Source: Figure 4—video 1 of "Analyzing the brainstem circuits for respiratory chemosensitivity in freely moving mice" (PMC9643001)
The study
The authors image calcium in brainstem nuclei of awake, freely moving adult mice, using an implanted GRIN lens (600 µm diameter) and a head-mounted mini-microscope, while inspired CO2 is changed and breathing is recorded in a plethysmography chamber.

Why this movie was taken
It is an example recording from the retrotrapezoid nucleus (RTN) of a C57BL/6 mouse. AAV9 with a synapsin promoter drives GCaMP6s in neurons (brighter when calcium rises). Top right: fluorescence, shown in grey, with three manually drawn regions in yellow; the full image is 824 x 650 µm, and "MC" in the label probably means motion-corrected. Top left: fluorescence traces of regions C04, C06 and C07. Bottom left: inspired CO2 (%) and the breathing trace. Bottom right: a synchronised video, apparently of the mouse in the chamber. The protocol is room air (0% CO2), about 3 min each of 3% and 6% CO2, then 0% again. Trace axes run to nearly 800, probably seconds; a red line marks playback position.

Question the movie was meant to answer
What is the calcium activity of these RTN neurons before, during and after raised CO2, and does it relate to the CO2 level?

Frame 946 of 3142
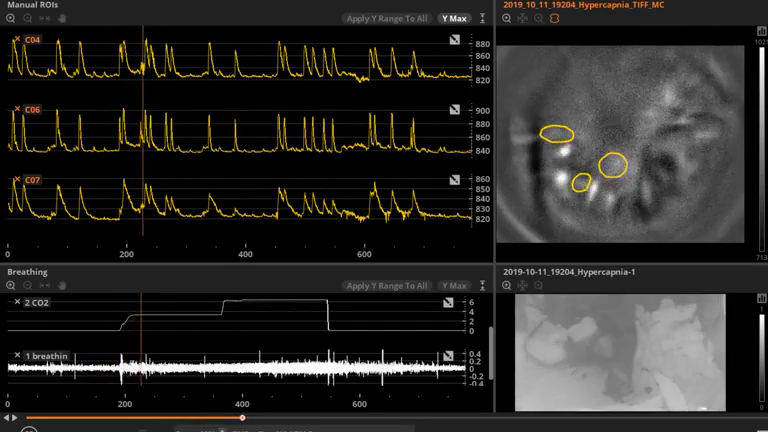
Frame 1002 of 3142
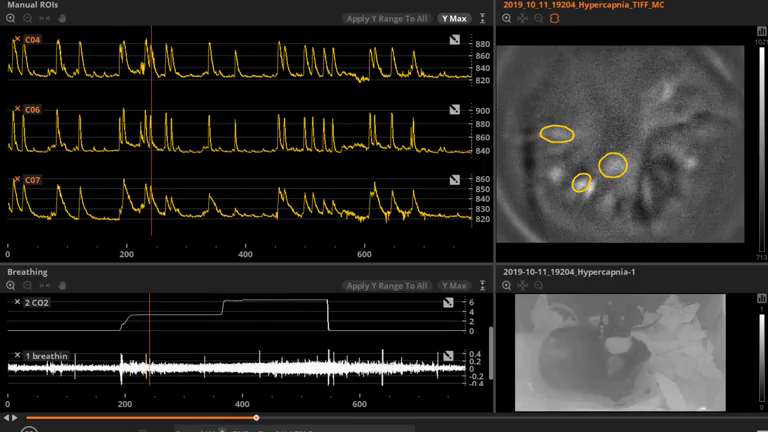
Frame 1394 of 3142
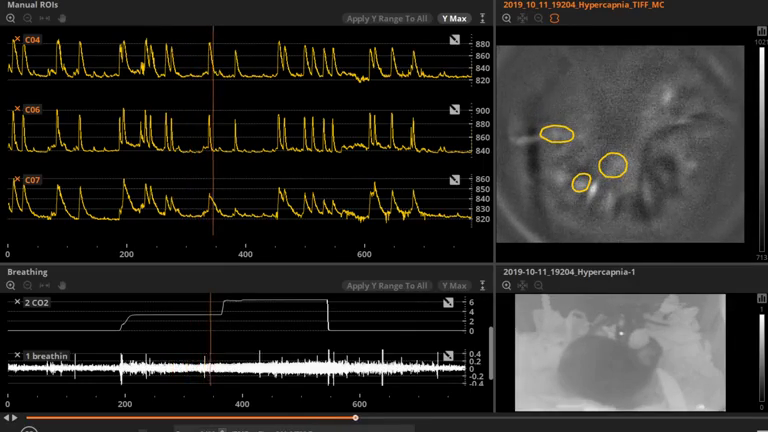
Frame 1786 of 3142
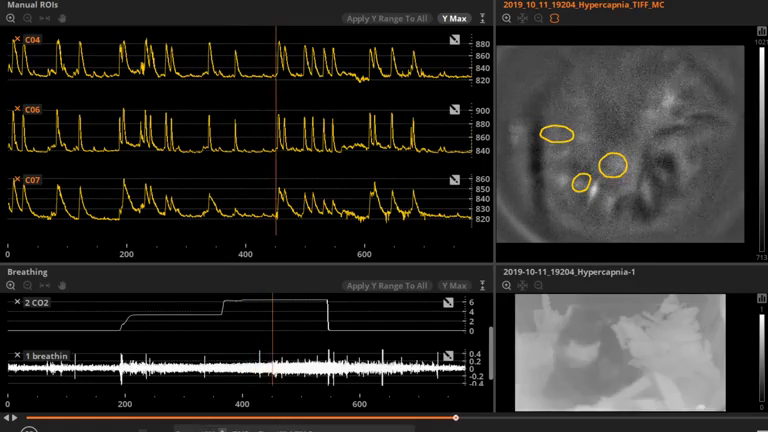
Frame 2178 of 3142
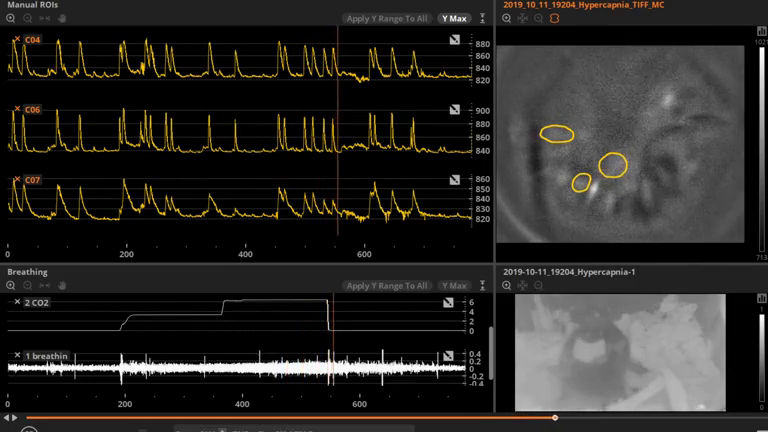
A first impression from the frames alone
A second ensemble lights up about half a minute after both CO2 arrival and CO2 removal. Seen: these neurons flare strongly near 227 s, about 30 s after CO2 arrives, and climb from about 580 s to an intense plateau near 588–593 s, starting about 33 s after CO2 is removed. They stay quiet for most of 3% and 6%, and frames after the 3% to 6% step show no comparable flare. Inference: this could be a response to a change in CO2 in either direction, or post-inhibitory release at washout. Against it: they also brighten weakly near 91 s in room air, and all three episodes come with mouse activity and deeper lens-edge shadows, so behaviour or focus is a strong alternative.

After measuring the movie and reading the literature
Two brainstem cells active around CO2's start and end
Two nerve cells brighten shortly after the mouse starts and stops breathing extra CO2, but they also brighten when it moves in plain air, and the authors already outlined one of them and named this pattern in the same recording.

What could not be tested comes first: there is one recording, with one CO2 onset, one step up and one removal, and no sham switches, scored behaviour or matched repeat of these cells. Cause is therefore untested.

The observation is real in both named cells. They light up together near 228 s and more strongly near 593 s, by more than 100 grey levels on a noise of 2-3, as compact spots. One correction: they start to brighten at CO2 arrival, with the sharp flare about half a minute later. After removal they reach a fifth of their peak at 28-30 s and their maximum at 48-49 s.

They are not an undescribed ensemble. Figure 2-video 2 is the same recording, and its region C11 is drawn on the lower cell; the published trace matches mine at r=0.88. The authors class it as 'excited-adapting', say such cells often rebound, and that they 'essentially encoded the beginning and end of hypercapnia'. Two of ten adapting rows from mouse 5 have this shape. That the second row is the upper cell is inference.

A response to any CO2 change fits two of three changes: the step to 6% gave nothing. The cells also flare in plain air and again more than two minutes after removal. All seven episodes in which both cells are bright fall inside movement bouts. Yet with the mouse moving in 6% CO2 they average about zero, against +20 to +49 under the other conditions, whichever movement threshold is used. Another adapting cell in the field, C08, does follow movement at 6% (rho 0.84, against -0.31 for C11).

My favoured reading, at 0.45, is activity linked to behaviour or arousal that high CO2 suppresses. Several measurements count against it or weaken it. One of three movement bouts outside 6% gave only a weak response. Only one bout includes 6%. Brightness follows the lens-edge shadow (rho about -0.5); matching for shadow keeps the 6% silence at moderate depth (34 moving samples), but only two samples exist at the deepest shadow, so a focus contribution remains possible. In mouse 5's second session, none of nine adapting traces looks flat at 6%, although cells are not matched there.

The paper compares movement with fluorescence for one example cell, which is also silent in CO2 and returns afterwards. I found no such comparison for these two cells. The closest other paper I opened, PMC10773801, repeats the same definition.

Verdict: real, ordinary for this dataset, and already published there. What is left is a narrow question about two cells.

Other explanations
1. Detection of CO2 change in either direction (about 0.1). For: 2 of 3 CO2 changes are followed by a large flare. Against: 1 of 3 (3 to 6%) is not; flares also at 75-92 s in plain air and at 676-687 s.
2. Post-inhibitory rebound or release from adaptation without a behavioural trigger, the authors' reading (about 0.25). For: silence through 6% including movement; largest response 28-49 s after removal. Against: does not explain the air flare; one washout only.
3. Movement or focus artefact (about 0.07). For: 7 of 7 episodes occur during movement; brightness follows the edge shadow, rho about -0.5 overall and -0.65 to -0.67 after removal; at the deepest shadow (10-25 grey) only 2 moving 6% samples exist for comparison. Against: at matched shadow 25-45, 34 moving samples at 6% average about -4 to +2, against +23 to +36 in 79 moving samples elsewhere; 450-545 s has like motion (4.2 versus 3.9 and 4.8) and like shifts; spots stay compact and in place.
4. Behaviour type alone, no CO2 suppression (about 0.13). For: body posture differs between bouts; the weak 329-340 s bout. Against: in the same field C08 does follow movement at 6% (rho 0.84) while C11 does not (-0.31). Not excluded; behaviour was not scored.

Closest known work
PMC9643001 (source, opened): same recording, same cells, same pattern, named EA with rebound; a movement comparison for one example cell. Left as new: only the bout-by-bout comparison of these two cells with movement across CO2 levels.
PMC10773801 (opened, passages): same approach and the same EA definition with rebound; accepts cells whose signal is absent of or unaffected by movement. Differs in its subject, epilepsy.
PMC10203288 and PMC5762684 (titles and openings only, not opened): breathing and parafacial neurons in running or exercise; whether they image such cells was not checked.

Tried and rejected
- First digitisation of the published traces was spoiled by empty columns; redone in a check and only those values are used.
- GFP comparison by grey level: display scaling differs, not used. Published GFP traces mostly dip.
- Rigid shift as sole cause: same range at 6% without flares.
- Focus as sole cause: not at matched edge shadow 25-45; cannot be tested at deeper shadow (2 samples).
- Display rescaling or bleaching: panel mean 79.9-82.0 throughout.
- The first 90 and last frames repeat the end of the recording and were left out.
- Breath-level breathing cannot be recovered from the compressed panel.
- Circular-shift test supports a link with movement but rests on few bouts.

